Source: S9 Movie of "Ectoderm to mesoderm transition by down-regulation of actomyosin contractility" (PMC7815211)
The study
The authors compare ectoderm and mesoderm of the early Xenopus gastrula, as single cells, small groups and tissue explants, and test how regulators of the Rho/Rho-kinase pathway affect their behaviour.

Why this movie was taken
It belongs to a series of explant films comparing control, drug-treated and manipulated tissues. Here the tissue is the inner layer of the ectodermal animal cap from embryos injected with 250 pg of mRNA for Rnd1, a small GTPase known to antagonise RhoA. The dissected piece (about 200 to 300 µm) was left to round up for about 45 min, then placed on fibronectin-coated glass. Single panel: bright field (grey) merged with blue, which is Hoechst-labelled nuclei (stated for the first film of the series, presumably the same here). 10× objective, one frame every 2.5 min; printed clock (h:min:s) from 00:00:00 to 02:52:30. The scale bar is unlabelled; it is probably 100 µm, as in the related figure.

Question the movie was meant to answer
How do the outline, area and cell arrangement of an Rnd1-expressing ectoderm explant behave over time on fibronectin?

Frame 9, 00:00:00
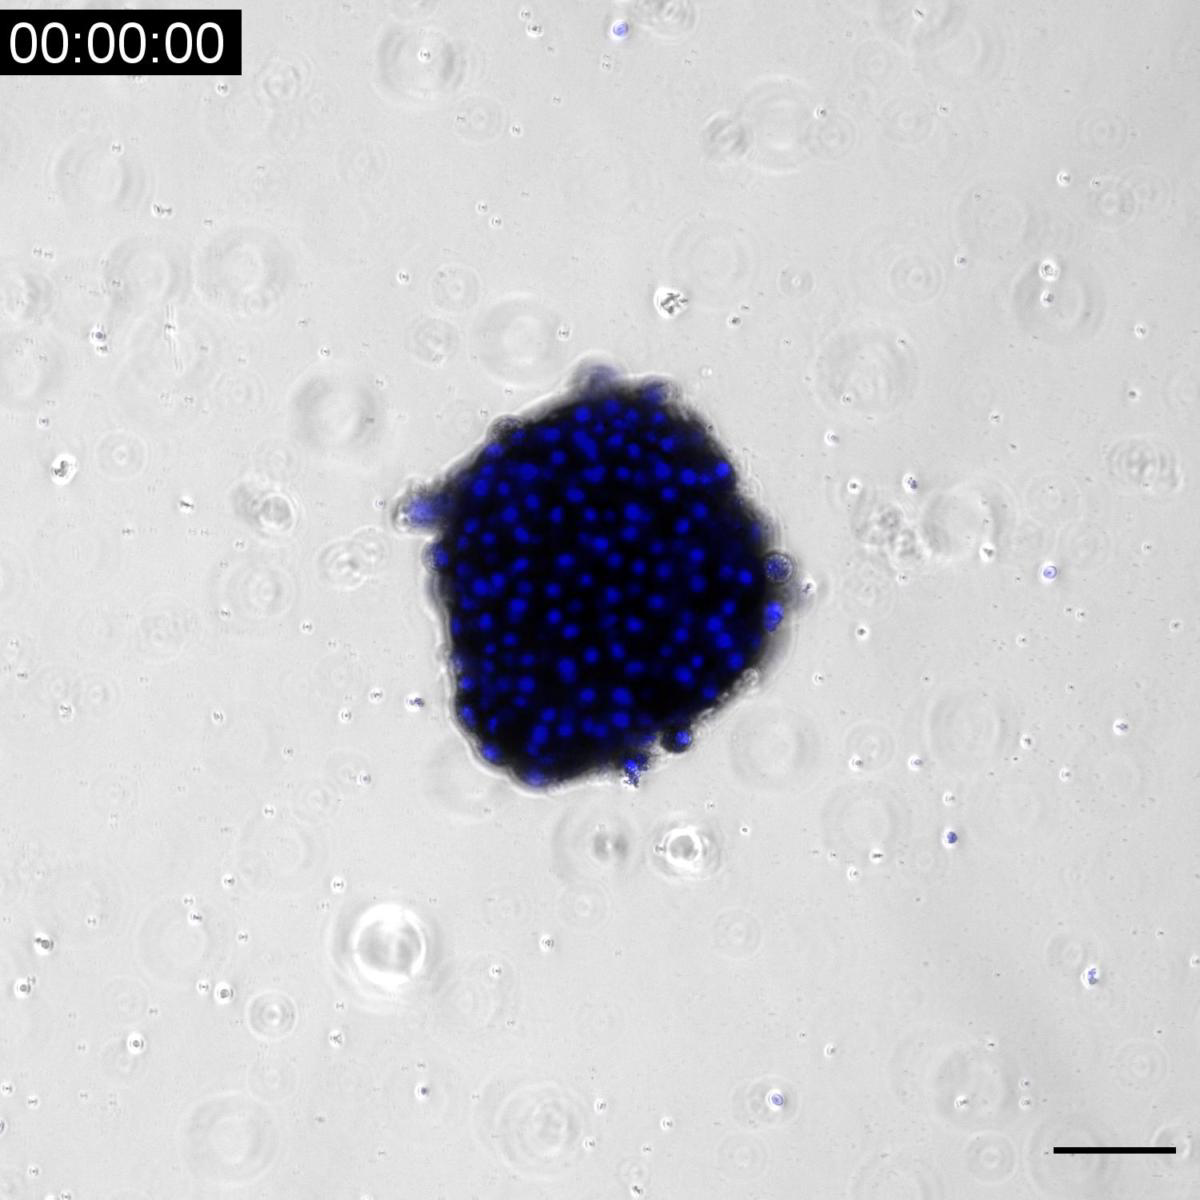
The explant is a piece of inner animal-cap ectoderm: yolk-rich gastrula cells held together by cadherin adhesion and wrapped by actomyosin cortices, which RhoA and Rho-kinase keep contractile. In normal ectoderm, high cortical tension is known to favour compact, rounded tissue, while integrins can bind fibronectin, the matrix that lines the blastocoel roof. Mesoderm of the same stage is softer and more migratory. Rnd1 antagonises RhoA, so the experiment asks whether lowering that tension lets ectoderm cells flatten, adhere and spread, and whether they stay together as they do so.

At the start the tissue is still a compact, multilayered mass, roughly 300 µm across if the bar is 100 µm. Yolk and thickness make it nearly opaque, and Hoechst-labelled nuclei lie closely packed at several depths right up to the margin. No thin sheet of cells or broad lamellipodium extends onto the fibronectin, so spreading has not visibly begun. The outline is bluntly angular rather than smoothly round, with one knob of cells jutting out and a few round cells bulging from the edge. These could reflect incomplete rounding, weakened surface tension or dissection damage; a single frame cannot separate them.

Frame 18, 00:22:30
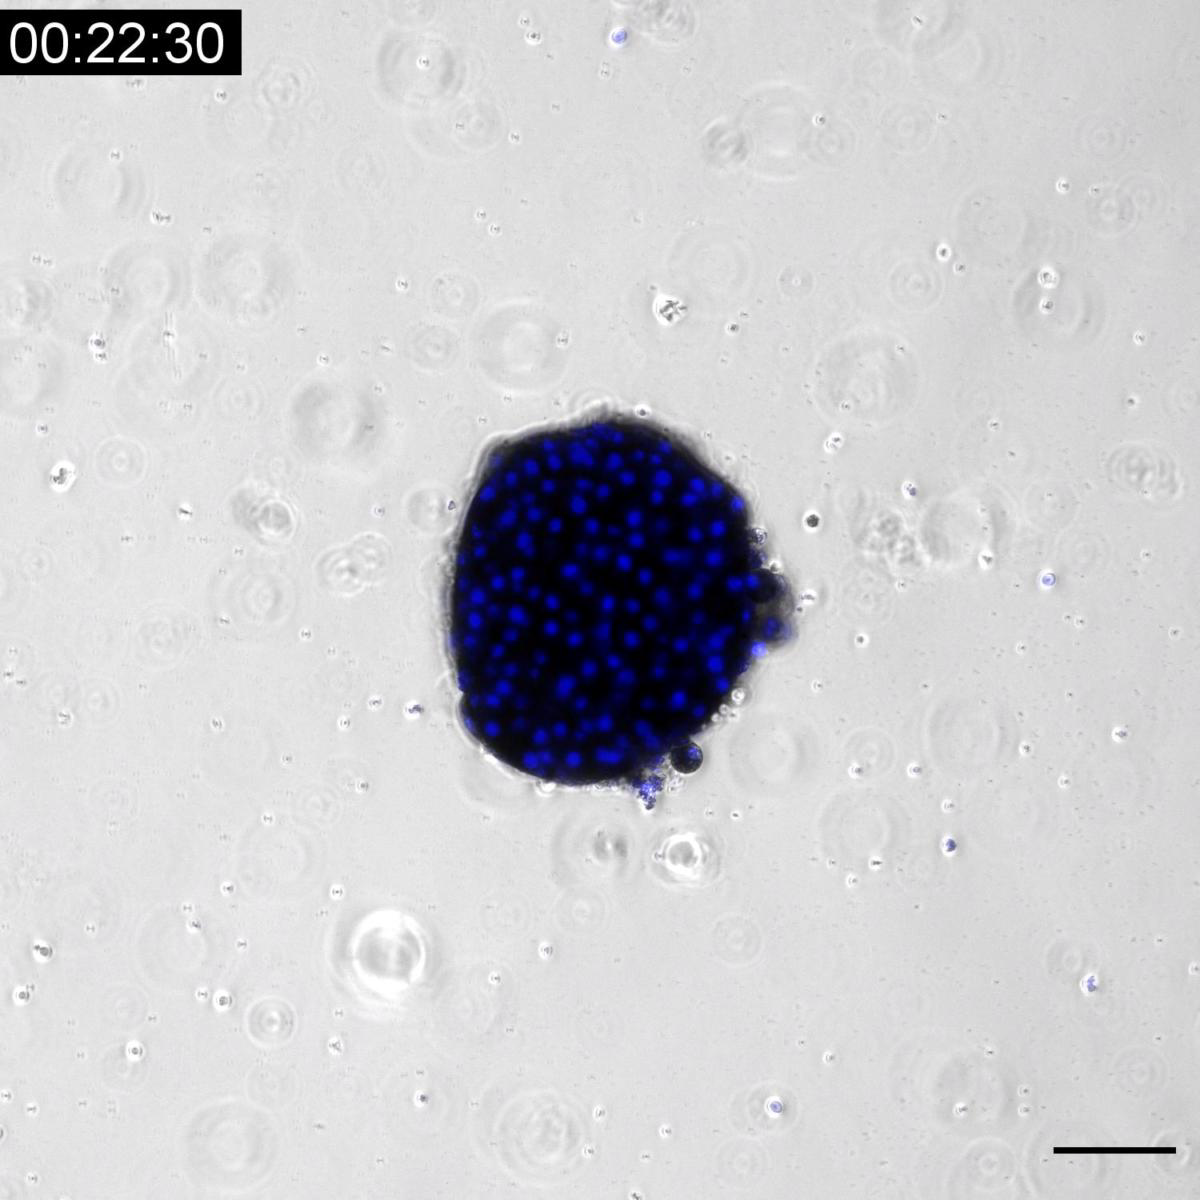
The explant is still rounding up rather than spreading: its cells pull together and minimise exposed surface, as cohesive tissues do when cadherin adhesion and cortical contractility generate surface tension. The protruding knob shortens within 5 min and is largely drawn into the mass by 10-15 min. The angular margin then smooths into a continuous curve, and change slows. The outline shrinks by roughly a tenth or more, so the tissue has probably become thicker or more compact, although height is not visible. Rnd1 at this dose therefore has not abolished tissue tension or cohesion.

A few round cells do not join in. One at the lower edge stands further out as the tissue draws in, and a small cluster on one flank becomes more distinct; these are probably weakly adherent or damaged cells. No lamellipodia or thin sheet appear, so integrin-based spreading is not yet evident. The knob's absorption suggests that the initial irregularity was mostly incomplete rounding.

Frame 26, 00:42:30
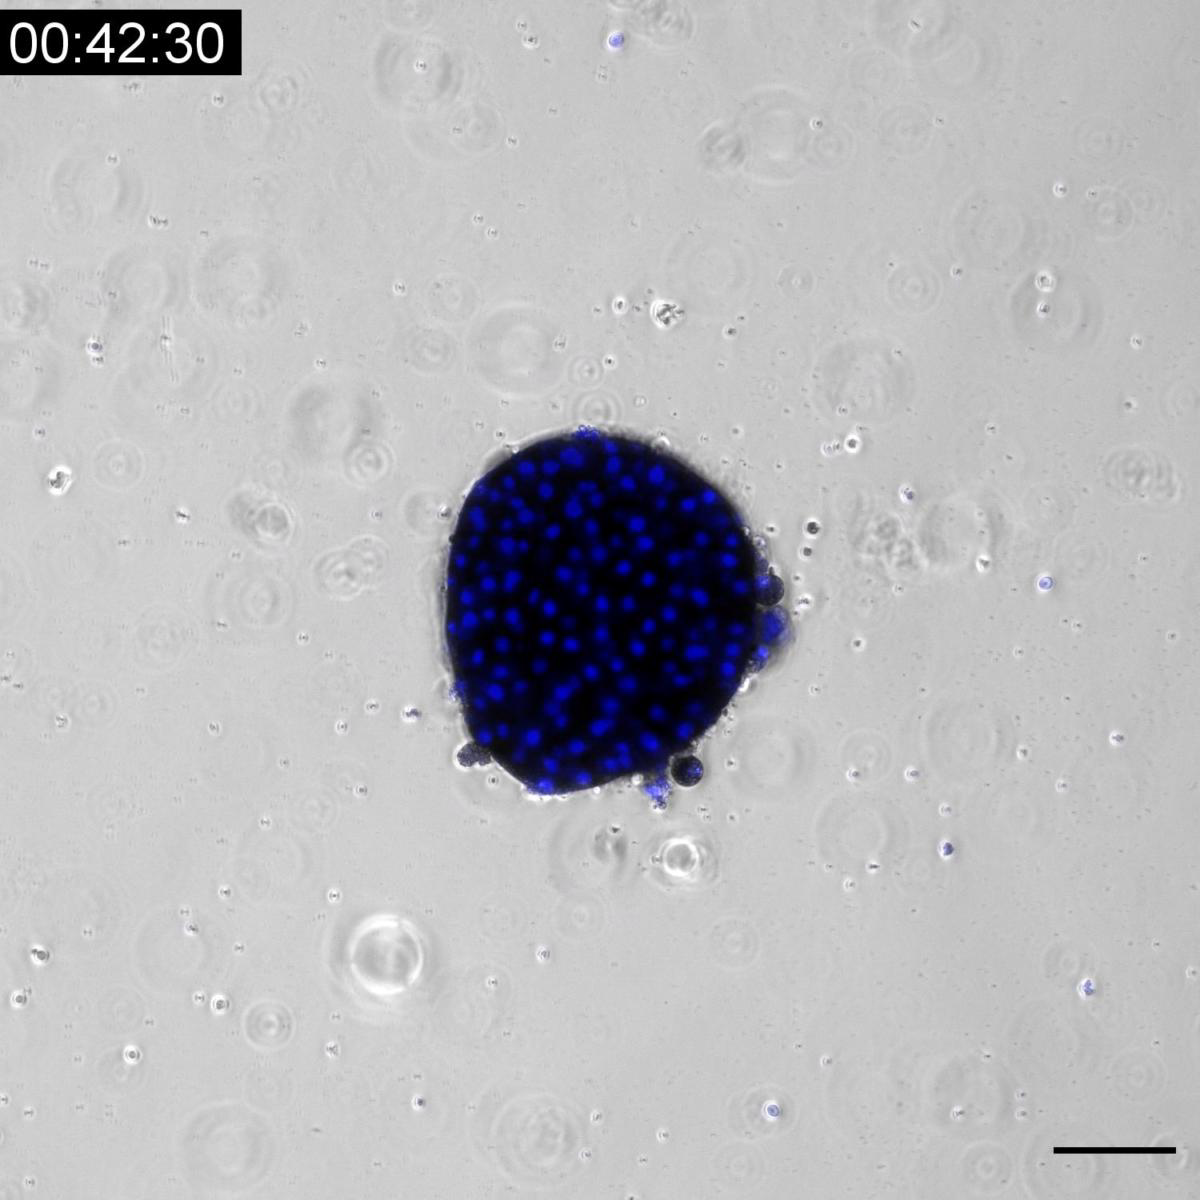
The explant now holds a near-steady compact shape: cohesion and residual cortical tension still balance any tendency to spread on fibronectin. Its projected area barely changes over 20 min, so the earlier contraction has largely stopped. The upper margin keeps smoothing as its shallow angles round off, while the lower margin develops a blunt corner by about 40 min. That corner could be an early local adhesion or a slight shift of the mass; no lamellipodium or thin sheet extends from it, so spreading is still not evident.

Loosening is confined to single cells at the surface. A round cell appears at the lower flank between 32:30 and 35:00 and looks less regular by 42:30, and cells on the opposite flank separate into more distinct spheres. Reduced RhoA signalling might weaken their attachment, but damage or shedding is equally possible. The nuclei remain closely packed within an opaque mass, which indicates that the tissue is still multilayered.

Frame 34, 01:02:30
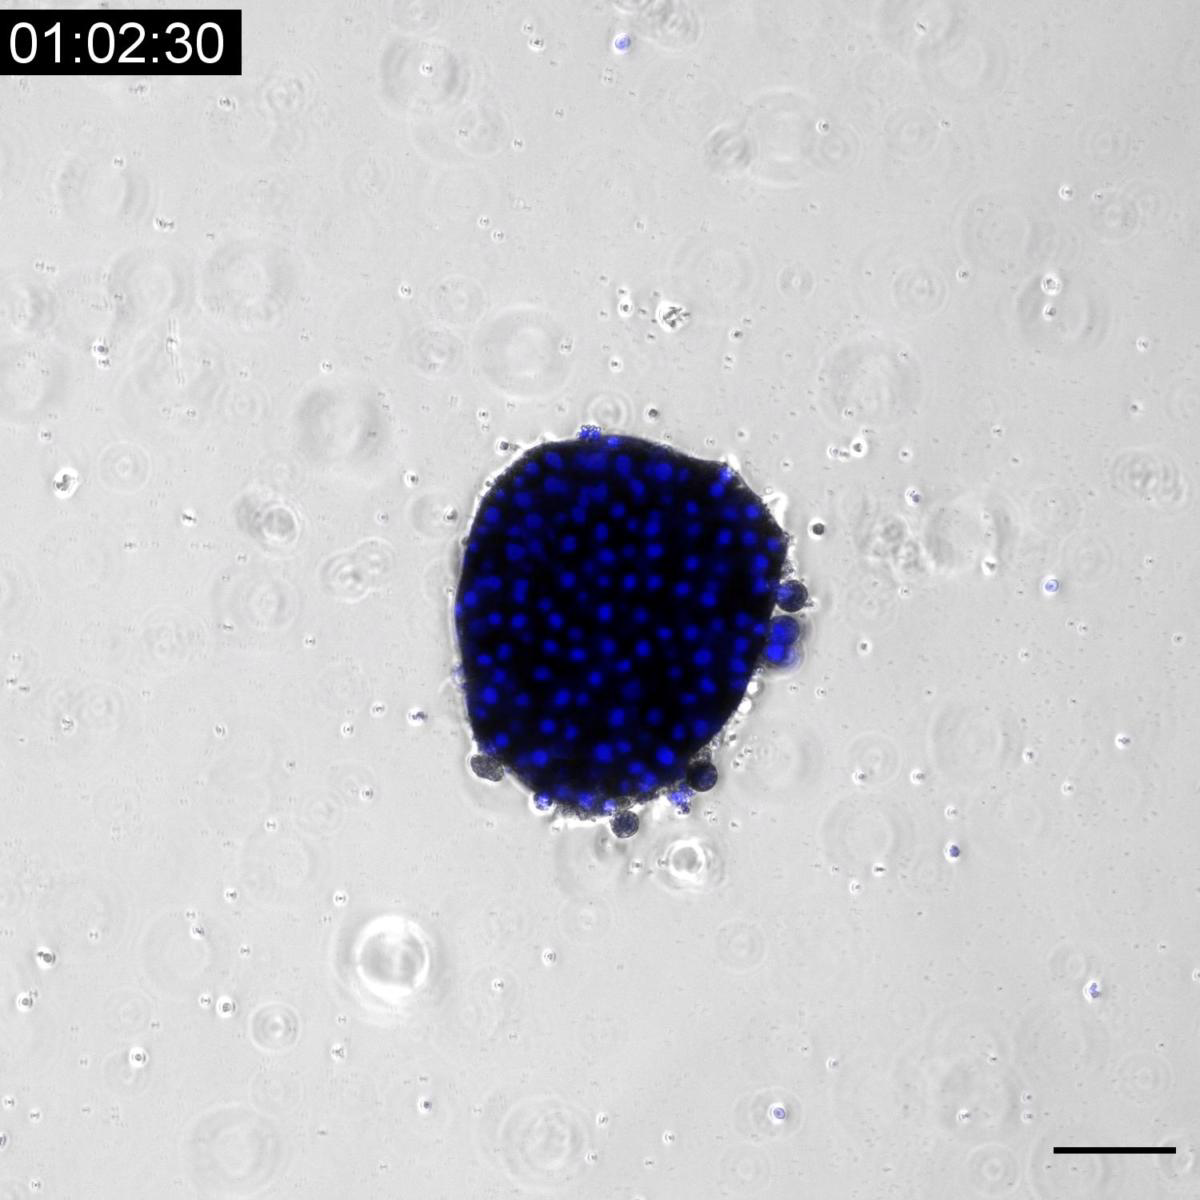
The explant has probably begun to spread: cells at parts of its margin are starting to grip the fibronectin and push outward, tipping the balance against the tissue's surface tension. The change comes late. The outline is nearly steady until about 50 min, then the upper flank beside the loose cells pushes out by about 10–15 µm into an angular shoulder from about 55 min, and the lower margin advances by 60 min. There the edge becomes irregular, grainy and fringed with bright material, as expected if marginal cells are flattening into short protrusions, though individual lamellipodia are not resolved. Projected area rises by only about 5%, while the opposite flank hardly moves or draws in slightly, so part of the change could be a shift of the mass.

Lowered RhoA signalling could ease this by softening the cortex, but without a control here that remains a guess. The tissue stays cohesive and multilayered, with nuclei still packed in an opaque core. One more round cell appears below the lower margin, blurred at 52:30 and sharp by 55:00, so it probably dropped from higher on the tissue. The advancing edge then closes most of the gap to it, so isolated shedding is not tissue dispersal.

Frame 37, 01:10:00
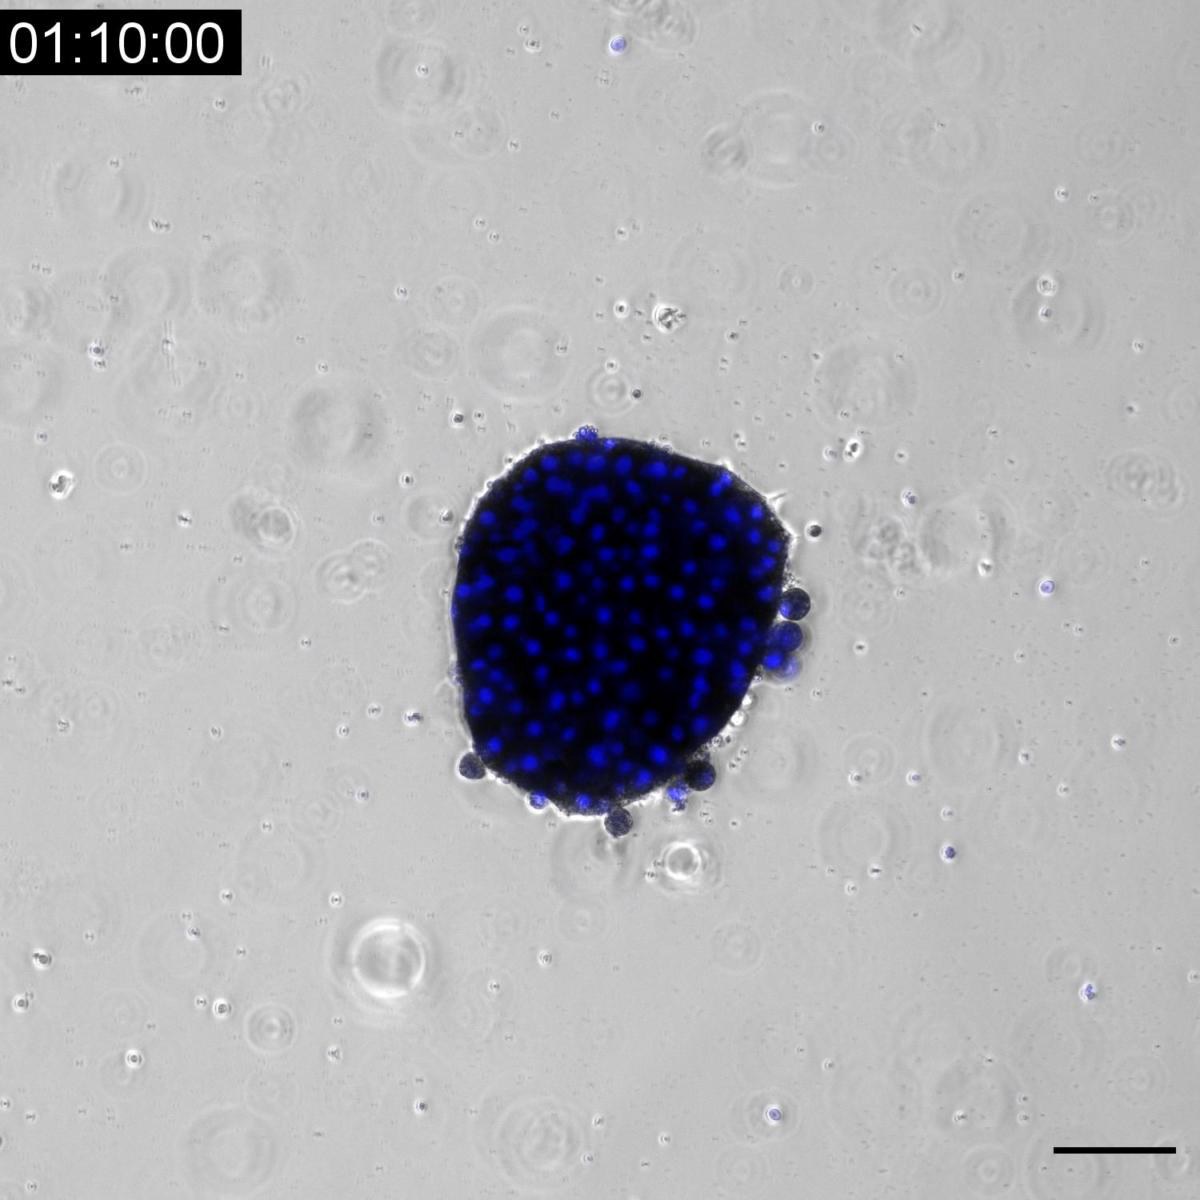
The explant has not committed to spreading. Its lower margin pulls back and re-extends, so any grip on fibronectin there is still weak enough for tissue tension to overcome. By 1:05 the grainy fringe has withdrawn, reopening the gap to the round cell below. The margin then creeps back and nearly meets that cell again by 1:10, with little net gain in area. Such cycling would fit short protrusions that attach and fail, though a small rocking of the mass could look similar. The previous note's advance at this edge is therefore weaker evidence for spreading than it seemed.

On the upper flank, the shallow dip beside the shoulder partly fills and a blunt corner persists, suggesting local pushing or anchorage against continued smoothing. The round cells on that flank, and the one at the opposite lower corner, stand out more distinctly, so weak attachment remains limited to a few surface cells. The nuclei-packed core stays compact and cohesive.

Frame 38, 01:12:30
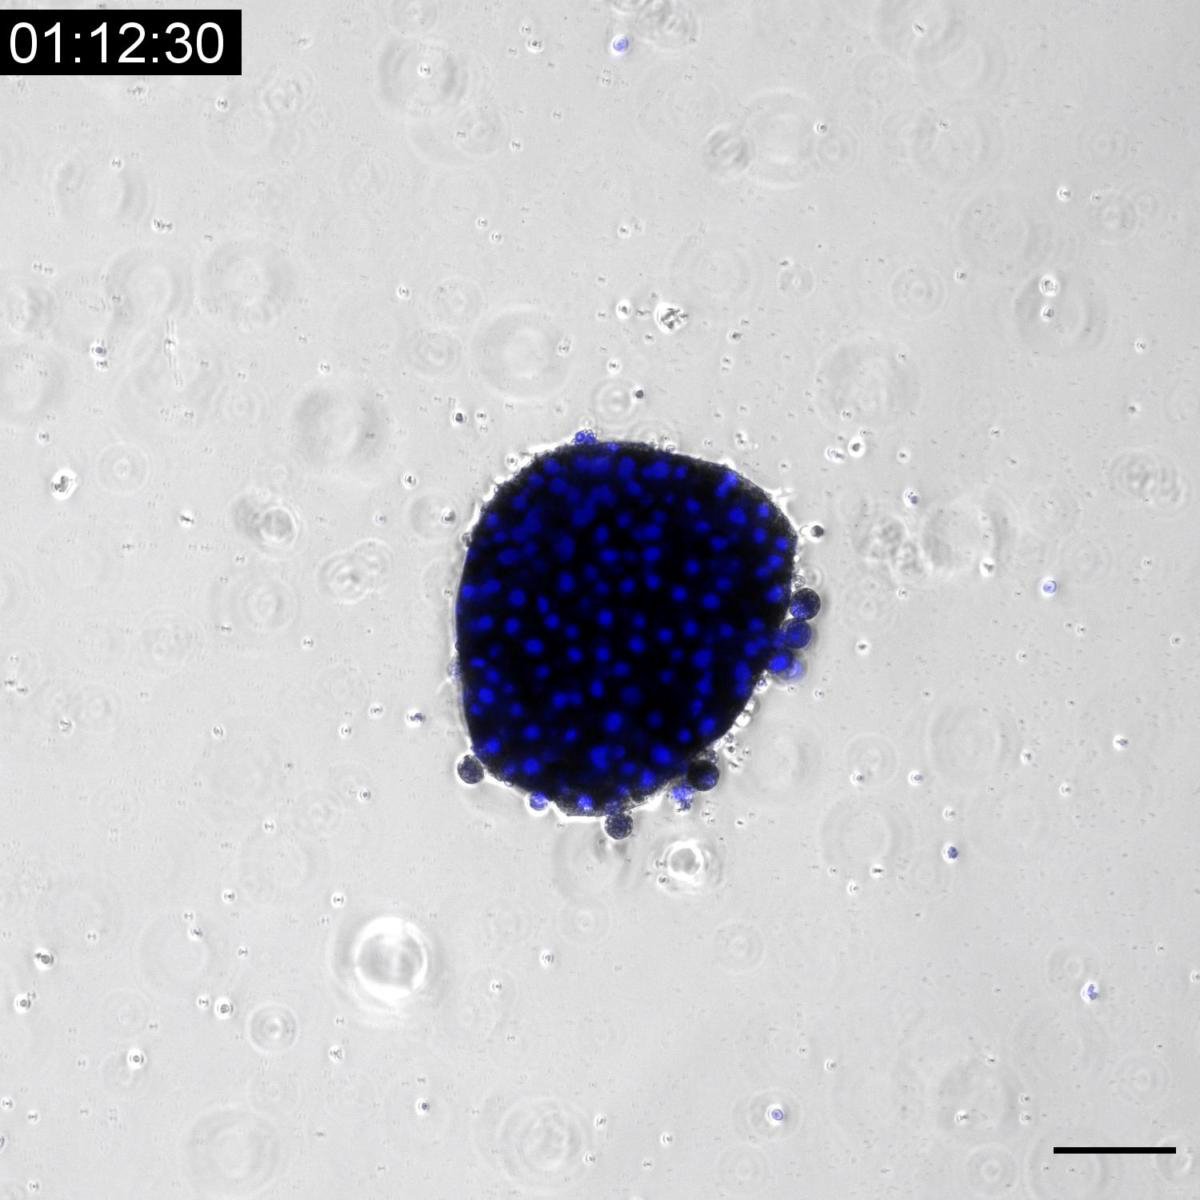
The explant shifts its mass rather than gaining much ground: one side draws in while the flank carrying the loose cells bulges outward, and the projected area changes little. Both movements are only a few micrometres, but they exceed the drift of the surrounding field. The upper margin opposite the shoulder pulls inward, leaving brighter, beaded material along its edge. This could be retraction fibres, small blebs or debris exposed as the tissue recedes. Nuclei beneath that margin shift inward and look more blurred, while those near the shoulder move outward, so the tissue is deforming or tilting rather than simply sliding.

Two of the round flank cells are carried outward with the margin, which suggests they are still attached. Local contraction on one side, with weak anchorage or protrusion on the other, would fit, but so would a small roll of a poorly attached mass. The lower margin holds its position against its neighbouring round cell, and no thin sheet appears, so sustained spreading is still unproven.

